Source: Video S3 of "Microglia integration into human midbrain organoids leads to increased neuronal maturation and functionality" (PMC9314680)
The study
The authors derive macrophage precursors from human induced pluripotent stem cells (iPSCs) of three healthy individuals (lines K7, 163 and EPI), differentiate them into microglia, and add them to iPSC-derived midbrain organoids to test what they do there.

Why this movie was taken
It is part of the functional check of the microglia alone, in 2D culture without organoids, before they are used in organoids. Cells here are from the EPI line, seeded in chamber slides and given zymosan (yeast) particles. Grey appears to be transmitted light; green is presumably the zymosan, though the paper does not state the colour for this movie. Spinning-disc system; 100 frames were acquired over 3053.27 s (about 30 s apart), then edited into a representative timeline played at 29.97 frames per second, so movie frames do not map simply to real time. No clock is printed. The movie opens as one panel (scale bar 50 µm); by the end there is a larger left panel (50 µm) and two right panels, apparently enlargements (20 µm).

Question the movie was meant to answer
What happens between the cells and the zymosan particles over time; are particles taken up, and if so when and where?

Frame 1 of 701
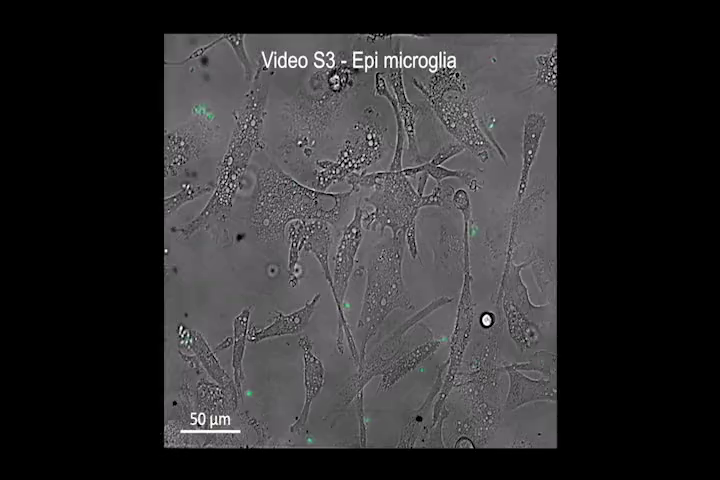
These are human iPSC-derived microglia, the brain's resident phagocytes, cultured alone and offered zymosan, yeast cell-wall fragments rich in β-glucan. In other work, phagocytes recognise zymosan through receptors such as Dectin-1, with TLR2 contributing to the inflammatory response. Receptor binding drives actin to push membrane around the particle, and the closed phagosome then moves inward and fuses with lysosomes. The experiment asks whether these cells can do this before they are placed in midbrain organoids.

At the start the microglia are adherent and varied in form: some are long and bipolar with thin processes, others broad and flattened. Many are packed with round vesicles, which could be vacuoles, endolysosomes or lipid droplets; transmitted light cannot separate these. The fluorescent particles, presumably zymosan, are sparse. Several lie free between cells, including one just beyond the tapered tail of a slender microglial cell, while others touch cell edges or processes.

One elongated cell already has a cluster of refractile bodies with weak fluorescence at its end, so binding or uptake has probably begun there. A single flat view cannot tell attached particles from internalised ones; particles that later travel with a cell's interior would argue for uptake.

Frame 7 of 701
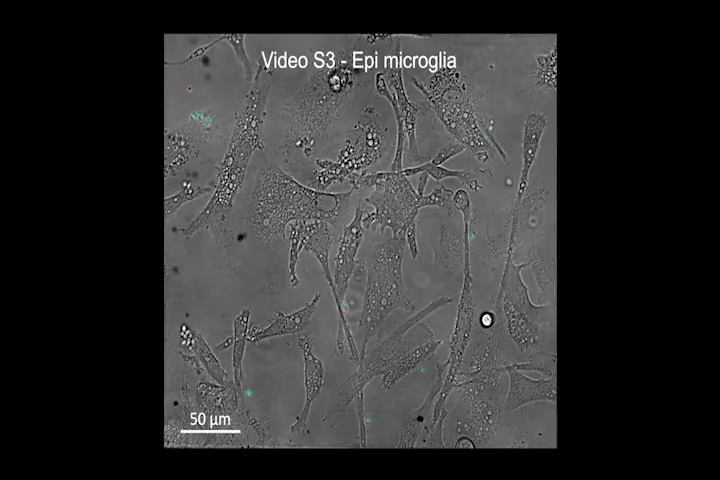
The microglia are still at the encounter stage, with no clear engulfment yet. Their bodies and long processes hold nearly the same shape, while vesicles inside them shift slightly, as expected of living cytoplasm.

The zymosan is moving with the medium. A small dark particle above the upper-left cluster travels about 16 µm toward it and begins to show fluorescence on the way, so it was already there rather than newly arrived. The particle beside the long slender process slides about 4 µm in a similar direction, one near the lower edge of the field is gone, and out-of-focus round bodies come and go. Contact may depend partly on what is carried within a cell's reach.

The upper-left zymosan cluster has moved roughly 5 µm toward the granular cell below it while neighbouring cells stayed put. A thin, low-contrast lamella could be pulling it, but the loose particles move the same way, so passive drift is the simpler reading. The refractile cluster at the end of the lower-left elongated cell stays with that cell, consistent with firm attachment or earlier uptake.

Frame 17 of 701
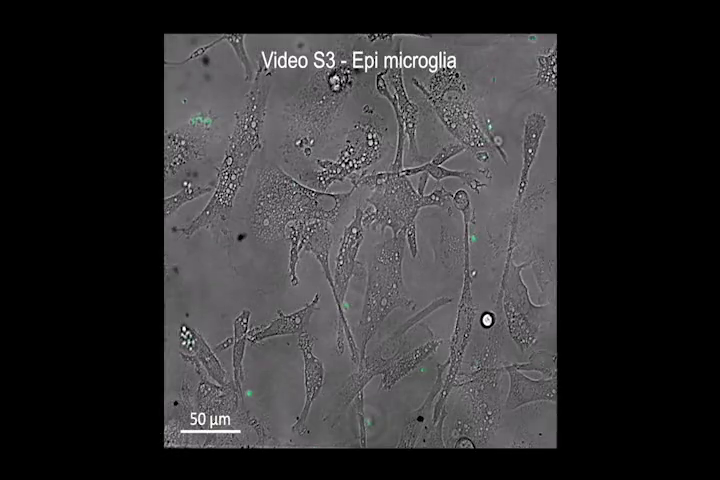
The microglia still seem to be making contact with zymosan, and no particle can be followed from a cell's edge into its interior. Almost all of the change comes in a single step at the end of the interval, so this probably represents only one acquisition, too short to judge slow engulfment.

The upper-left zymosan cluster has shifted a further 2–3 µm toward the granular cell and looks more compact. Repeated movement in one direction fits gathering by a thin lamella, where actin flowing rearward would drag bound particles inward. However, a small particle nearby now lies about 10 µm closer, if it is the same one, and has no visible cell contact. Drift therefore remains a real alternative.

The serrated microglial cell in the lower centre has lost the faint particle at its tip, and the tip looks blunter. Retraction with capture is possible, but no matching fluorescence appears inside, so detachment or loss of focus fits equally well. New particles have arrived near the upper right, so supply continues.

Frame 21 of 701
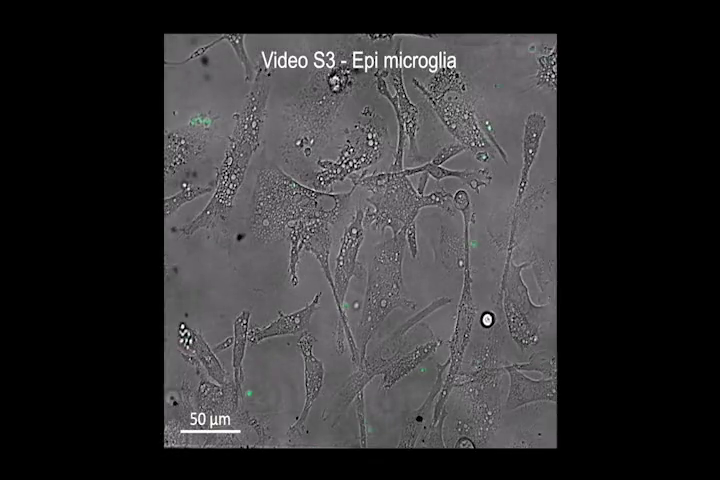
The zymosan now separates into particles that move with the medium and particles that are held. Several, including one beside the long slender microglial process on the right, have shifted roughly 5–9 µm in nearly the same direction, while the cells barely changed shape. A shared direction across unrelated cells fits drift better than transport along a process.

The particle by the crossed thin processes in the centre has stayed in place, as expected if membrane receptors have bound it, although it looks dimmer. The bright particle beside a cell tail at lower left is also fixed, but it may simply be stuck to the glass.

The upper-left cluster has paused, which weakens my earlier suggestion of steady pulling by a lamella. A spot near the edge of the broad granular cell, barely detectable before, has brightened in place, and a rounded body at the tip of the upper-right granular cell now shows fluorescence clearly. Both are candidate captures, but a particle could be lying on top and a small focus change could brighten it, so uptake is still not shown.

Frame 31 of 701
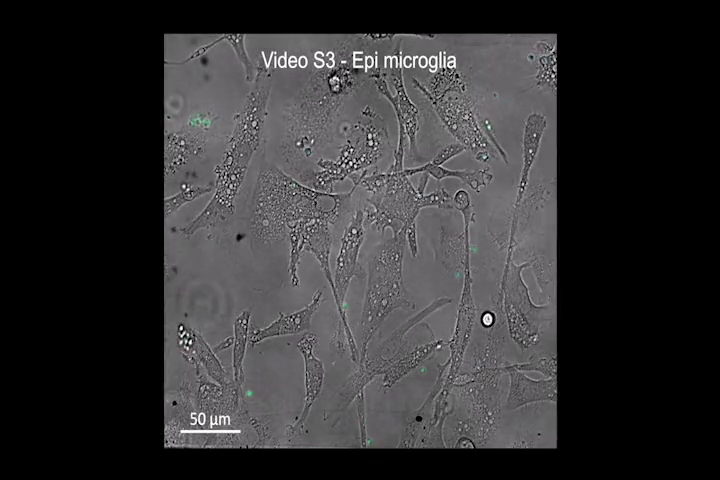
The microglia are now holding some zymosan while the rest drifts past them; no engulfment has yet been followed from start to finish. Free particles near the upper right and at the lower edge of the field have moved another 8–10 µm in broadly the same direction, which again favours drift. By contrast, the particle at the crossed thin processes stays put while an unlabelled round body beside it disappears, supporting its attachment to membrane or substrate.

The spot in the broad granular cell and the fluorescent body at the upper-right cell's tip also persist, making them better candidates for bound or internalised zymosan, although neither has moved inward. New fluorescence appears in the large, thin cell above the broad one, but it lights up a small round body already lodged there among refractile ones since the start. A held particle becoming detectable, perhaps through a slight focus change, therefore fits better than one just landing.

The particle beside the long slender process has slid about 4 µm along it, and another now lies on its opposite side. Cell shapes barely change, so whole-cell migration is not yet bringing in particles.

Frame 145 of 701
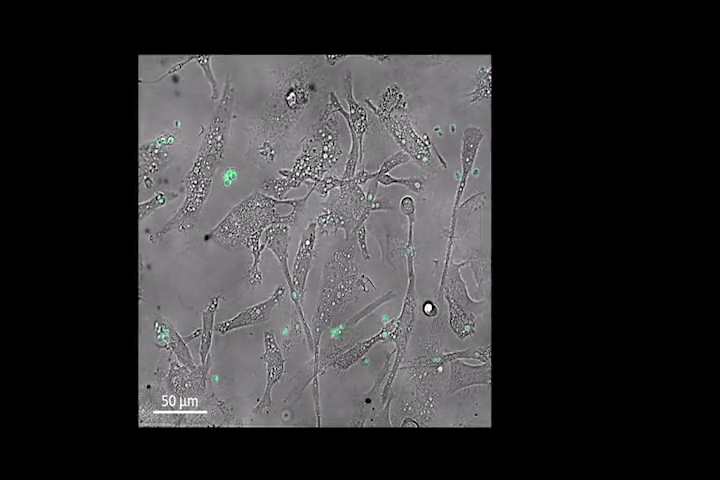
Several microglia have moved from contact to active gathering and probable uptake, although no membrane closure is resolved. The serrated cell's tip, facing the slender cell, breaks into ruffles around arriving zymosan, and by the end a round fluorescent body sits among refractile ones in that knot. Both cells' membranes are there, so the owner is unclear. At the upper-right granular cell, the tip particle is enclosed within the outline and stays there, while a cluster that landed beside the flank becomes a bulge of refractile bodies along the cell's edge. The upper-left granular cell's margin has reached the zymosan beside it, now separate round bodies with curved rims. Actin-driven wrapping would explain all of these, but particles lying on a cell could look similar.

Two particles hug a local swelling on the long slender process, suggesting that processes as well as cell bodies can capture. The lower-left cell holds several round fluorescent bodies at its end, probably phagosomes. The spots in the broad granular cell and the thin cell above it persist but dim.

Large clusters have appeared abruptly between cells, fitting settling from the medium. Free particles near the right-hand cell still drift, one now reaching its process.

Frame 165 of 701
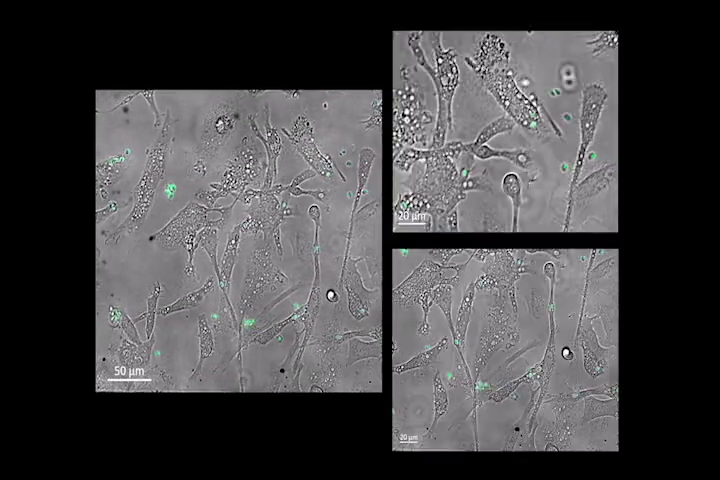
The microglia are holding the zymosan they have already bound while loose particles keep drifting. There is little new biology here: much of the interval re-lays out the movie, and the cells' overall shapes barely change, while the loose zymosan advances in several small steps.

Enlargement strengthens one uptake candidate: fluorescence lies among the vesicles inside the tip of the upper-right granular microglial cell, as expected of a phagosome, although a particle lying on top is still possible. The particle at the crossed processes and those at the slender process's swelling also stay put, so they are probably held by the membrane.

By contrast, the two particles flanking the right-hand process have slid roughly 8 µm along it, and the loose cluster near the lower centre has moved about 15 µm in a similar direction, ending beside a thin process. Both fit drift. The earlier particle that reached the right-hand process was therefore probably passing, not captured.

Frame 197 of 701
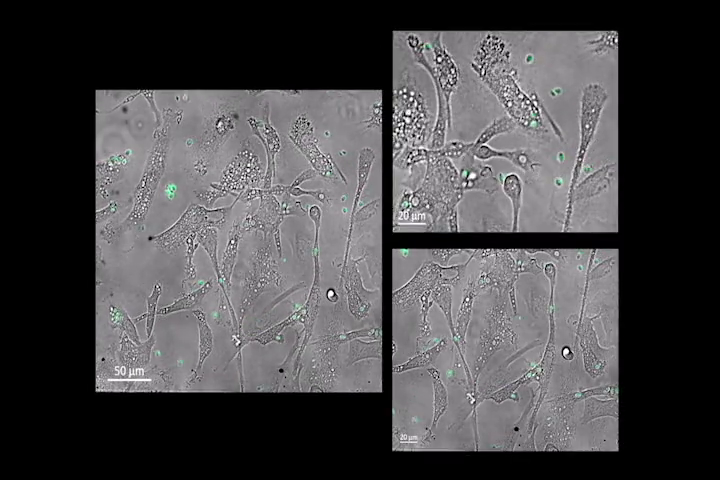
The microglia's membranes are now more visibly active around bound zymosan. Where thin processes meet the broad cell, a faint sheet from that cell's edge develops a curled, darker margin facing the round-headed cell. This looks like a ruffle, probably driven by branched actin. A fluorescent particle stays at the sheet's base while the refractile bodies beside it rearrange, which fits gathering or early wrapping. A new particle settles against the round-headed cell, apparently held, and another arrives beside a club-ended process near the top.

In the lower centre, the serrated cell spreads a scalloped margin. One lobe takes in a particle that had lain free beside the cell: it now sits within the lobe's outline, so here a cell has reached out to zymosan, although it could still lie on top. The other end spreads toward the loose cluster, which shrinks and loses its fluorescence, leaving refractile bodies at the thin process; drift or a focus change is likely.

The fluorescence in the upper-right granular cell's tip persists, further supporting uptake there. Free particles near the right-hand process slow after an initial drift, which could reflect weaker flow or adhesion.

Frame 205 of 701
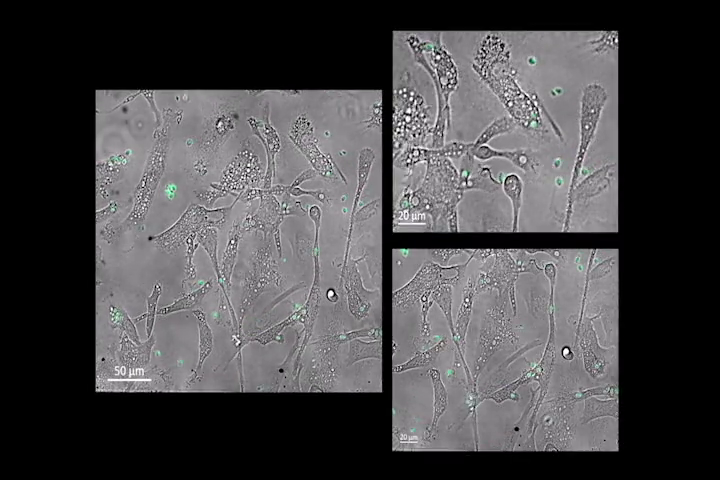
The broad microglial cell is still working its membrane around bound zymosan. In a single acquisition step, the curled margin of its thin sheet lengthens into a sinuous fold that reaches the particle resting against the round-headed cell. A ruffle sweeping by chance could do the same as a deliberate grab, and neither cell is seen to engulf that particle. Nearer the sheet's base, the brightest refractile body disappears while the fluorescent particle stays with smaller bodies below it. Rearrangement during wrapping, or a shift in focus, could explain this.

Fluorescence has returned at the lower-centre cluster beside the thin process, so its earlier loss was probably a change of focus or particle turnover rather than quenching in an acidified phagosome.

At the top, the club-ended process extends toward the particle already lying beside it, while the vesicle-filled neighbour closes in from the other side. The particle barely moves, so the membranes come to it, though which cell is binding it is unclear. The upper-right granular cell keeps its fluorescent bodies, while nearby free particles move only a few micrometres.

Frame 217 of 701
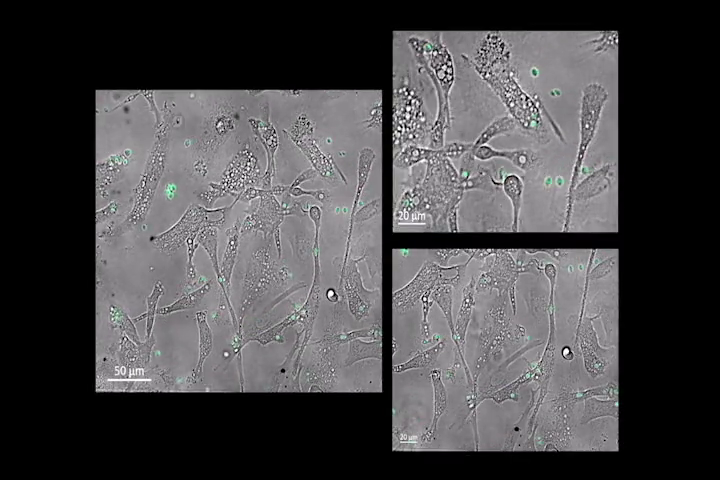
The broad microglial cell's ruffle is collapsing. The dark fold first reaches the round-headed cell's edge and holds for most of the interval, then shortens and thins in the last step, leaving a stub beside that cell. Ruffles normally fold back as their branched actin disassembles, so this probably ends one sweep. The particle at the round-headed cell's upper edge now looks fainter. It could have been partly wrapped or tilted out of focus, but it is not seen inside either cell. The particle at the sheet's base stays fixed.

In the lower centre, the cluster thins: a refractile body separates while fluorescent particles remain where the serrated cell's end meets the thin process, so capture there is selective at best. The particle within the serrated cell's lobe stays put.

At the top, the club-ended process and the vesicle-filled cell have closed on the particle from both sides. It lies in the seam between them, so it cannot yet be assigned to either. The upper-right granular cell extends a thin spike from its far end while keeping fluorescence at its tip. Two free particles by the right-hand process swing from stacked to side by side, so they are still loose.

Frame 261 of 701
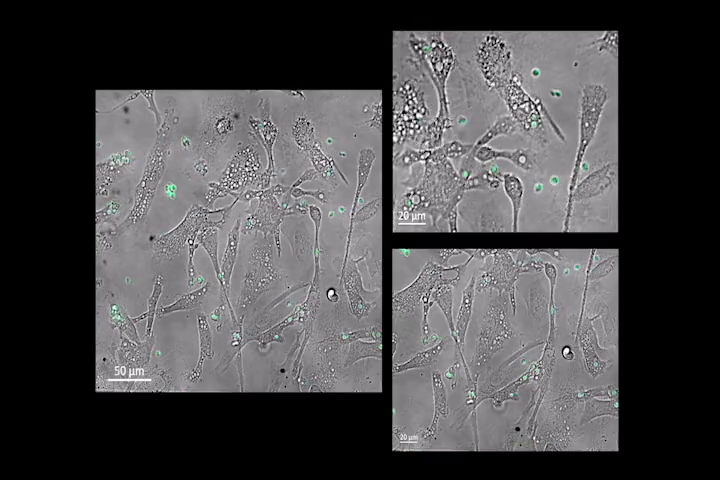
The broad microglial cell is still working on its zymosan. Its ruffle regrows into a zigzag fold toward the round-headed cell, then thickens and compacts into a dark, curled mass, so the earlier collapse ended one sweep but not the ruffling. As it compacts, the particle that rested on the round-headed cell moves roughly 7 µm away from it and ends against this mass. That fits membrane pulling a bound particle inward, probably by actin turnover and contraction, although closure around it is not seen.

The upper-right granular cell pinches in the middle and rounds its far end, while the fluorescent bodies stay among the vesicles at its tip, favouring uptake there. Actomyosin contraction could do this. At the top, the vesicle-filled cell narrows, leaving the fluorescent spot at the seam beside the club-ended process, which weakens it as that cell's catch. In the serrated cell, a round fluorescent body has slipped about 5 µm from the ruffled tip down the narrow neck, the first sign of inward carriage.

At lower left, the oblique cell's tail shortens, separating it from its neighbour. A new particle comes into focus between the granular cells and keeps moving, so supply by settling continues.

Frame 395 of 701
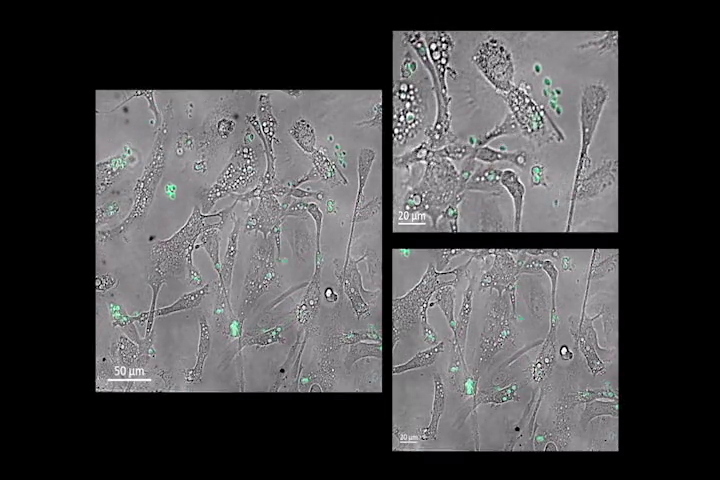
Several microglia carry zymosan inward here, although membrane closure is never resolved. In the serrated cell, two round fluorescent bodies move from the ruffled tip down the narrow neck into the cell body, each by about 13–17 µm. The cell withdraws from the slender cell and shortens, and the lobe's particle joins them. Bodies that keep their order inside a narrow, moving neck are good evidence for uptake, since particles lying on top would not readily follow.

The particle drawn to the broad cell's ruffle first sits there with a dark rim, as a wrapping membrane would give. The rim and ruffle then fade, and the particle lines up with refractile bodies inside the sheet, now reaching the round-headed cell. That fits wrapping followed by ruffle disassembly.

At lower left, the long-stationary particle beside a cell tail shifts about 5 µm and lodges at the flat cell's edge, so it was not simply stuck to glass, and the oblique cell extends toward the zymosan cluster. The spot at the top lies within the club-ended process. A large, bright clump builds at the slender cell's process but remains outside, as does a new row beside the upper-right cell's spike.

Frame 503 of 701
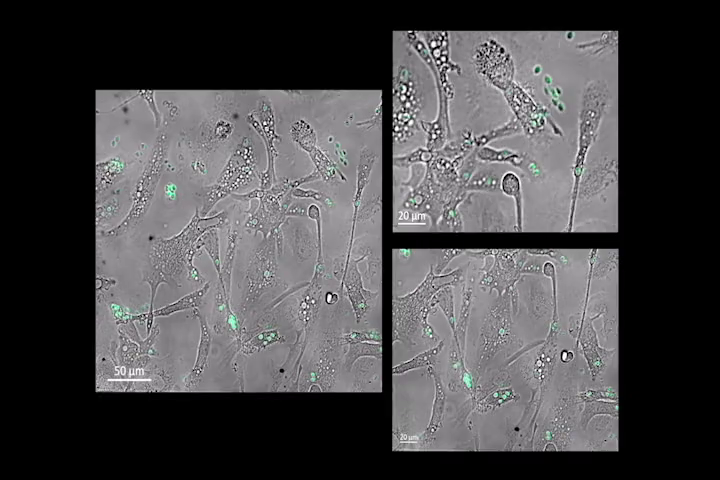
The microglia are taking up zymosan through processes as well as cell bodies, though no membrane closure is resolved. Soon after ruffling along the right-hand process, a fluorescent particle appears on it, and the outline then bulges around it. The particle moves about 12 µm toward the cell body together with this bulge, against the direction in which loose particles drift. Inward transport of a phagosome within, or tightly wrapped by, the process fits best, where earlier particles only drifted past; shortening of the cell body could contribute.

The finger-like process beside the broad cell has reached toward the neighbouring cluster with a thin lamella, and the particle at its upper edge now lies within its outline, probably through actin-driven wrapping. The round-headed cell has rounded up and pulled away, but the fluorescent bodies stay lined up in the broad cell's sheet, strengthening uptake there.

The serrated cell keeps its fluorescent bodies clearly inside its compact outline. The nearby clump keeps its length of about 12 µm but has moved about 5 µm up the slender cell's process, suggesting that this cell is towing it. By contrast, the row beside the upper-right cell has hardly moved and remains outside, perhaps stuck to the glass.

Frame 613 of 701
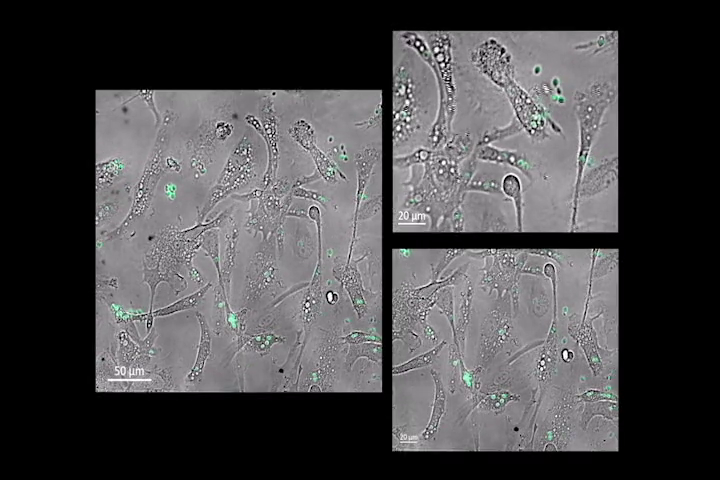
The microglia are consolidating zymosan they have captured while still probing for more. The finger-like process beside the broad cell has thickened, and the neighbouring cluster, which was separate from its tip, moves about 8 µm toward the cell and now lies against or within its far end. A large vesicle in that process shifts back the same way, so the process seems to reel the cluster in rather than simply spread to it, probably by actin-driven traction. The cluster then holds position, with one more fluorescent body further back inside. The broad cell's sheet keeps its row of bodies, as retained phagosomes would.

The right-hand cell fans out its upper end while its particle travels a further 8 µm or so toward the cell body, fitting continued inward transport, though cell movement may contribute. A second particle drifts in and now sits at the same edge, apparently bound.

The serrated cell respreads yet keeps its fluorescent bodies, strengthening uptake.

Correction: the row beside the upper-right cell is not all stuck, because several particles nearest the cell vanish abruptly. Its edge is active there, but entry is not visible, so drift remains possible.

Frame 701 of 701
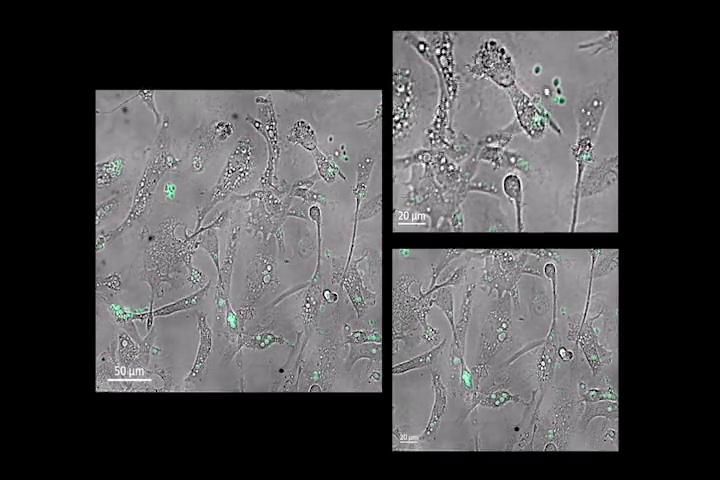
The right-hand microglial cell is now working membrane actively around its captured zymosan. Where its body narrows into the long process, the smooth outline gives way to a ragged, folded knot. The second particle first becomes a bright refractile body pressed against that edge, then fluorescence spreads through the knot and the particle is no longer separate, fitting capture. Branched actin probably drives this ruffling, although overlap or a focus change could also explain the merged signal, and no phagosome is seen to close.

The finger-like process grows jagged folds along its shaft while the zymosan at its end stays put, so it holds its catch while still probing. The upper-right granular cell and the serrated cell keep fluorescence among their vesicles. Beside the clump on the slender cell's process a ruffle appears, but the clump keeps its size, about 12 µm long, so it is held rather than broken up.

Overall, inward carriage and persistent retention during cell reshaping make uptake likely, at both bodies and processes. It is uneven: a clump lying free between two cells and the remaining row stay outside. Without a lysosome or acidity marker, digestion remains untested.

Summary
Human iPSC-derived microglia meet zymosan as it drifts or settles within reach, then hold it, probably through receptors such as Dectin-1 (known from other work, PMC10778119), and work actin-driven membrane around it. I give times as movie frames. New images arrive about every 7–8 movie frames throughout, so the pace is probably close to even, roughly 4 s per movie frame over a 51-minute acquisition; no printed clock confirms this.

In frames 1–31, particles mostly drifted while a few stayed at cell surfaces. By frame 145, the serrated cell's tip was ruffling around particles and fluorescence lay within several cell outlines. In frames 165–197, the serrated cell spread over a particle lying beside it. In frames 197–261, the broad cell's ruffle grew, collapsed, regrew and compacted, as a particle moved about 7 µm toward it; by frame 395 that particle lay in a row inside the cell's sheet. In frames 261–395, two bodies moved from the serrated cell's tip into its body. In frames 395–701, the right-hand cell carried a particle along its process, and the finger-like process drew in a cluster.

The upper-left cluster ends at the granular cell's tip, partly within its outline. A separate clump between cells arrived later and stays outside.

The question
Uptake is likely, and several particles can be followed from outside a cell, or from its tip, to positions within its outline, although membrane closure is never resolved. The best evidence is the serrated cell: two round bodies travel about 13–17 µm from its tip down a narrow neck (frames 261–395) and stay with the lobe's particle as the cell contracts and respreads (to frame 701). Second is the broad cell's particle, followed from the round-headed cell's surface, to a dark-rimmed stage at the ruffle, to the sheet (frames 177–395). Third is the right-hand process, where a particle moves about 20 µm toward the cell body, against the drift (frames 415–613). The upper-right granular cell keeps fluorescence among its vesicles from before frame 145 to 701. Particles pressed on a cell's surface and dragged along remain an alternative. A companion z-stack of other, stained EPI cells (Video S4) shows many particles clustered on or in cells, which the authors label internalised.

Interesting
First, processes capture zymosan and seem to send it inward, in the right-hand cell's process and the serrated cell's neck. This may let microglia feed far from the cell body. Confidence in the movement is high, but the motor is a guess, and shortening of the cell could contribute; live actin, microtubule and membrane reporters with z-stacks would test it.

Second, uptake is uneven. A clump between cells stays untouched from frame 145 to 701, while the serrated cell loads several particles. This could reflect reach, clump size, or differences in receptors or maturity between cells. The unevenness is clear; the cause is a guess. Tracking encounters per cell, then staining for Dectin-1 and microglial markers, with a Dectin-1 block, would help.

Third, some zymosan seems to be towed rather than wrapped at once. The finger-like process draws its cluster about 8 µm inward (frames 503–613), and the large clump moves about 7 µm up the slender cell's process (frames 395–701) while keeping a length near 12 µm, perhaps because it is too large to engulf quickly. Confidence is moderate, since drift could contribute. Myosin inhibition and pH-sensitive zymosan would separate pulling, sticking and uptake.

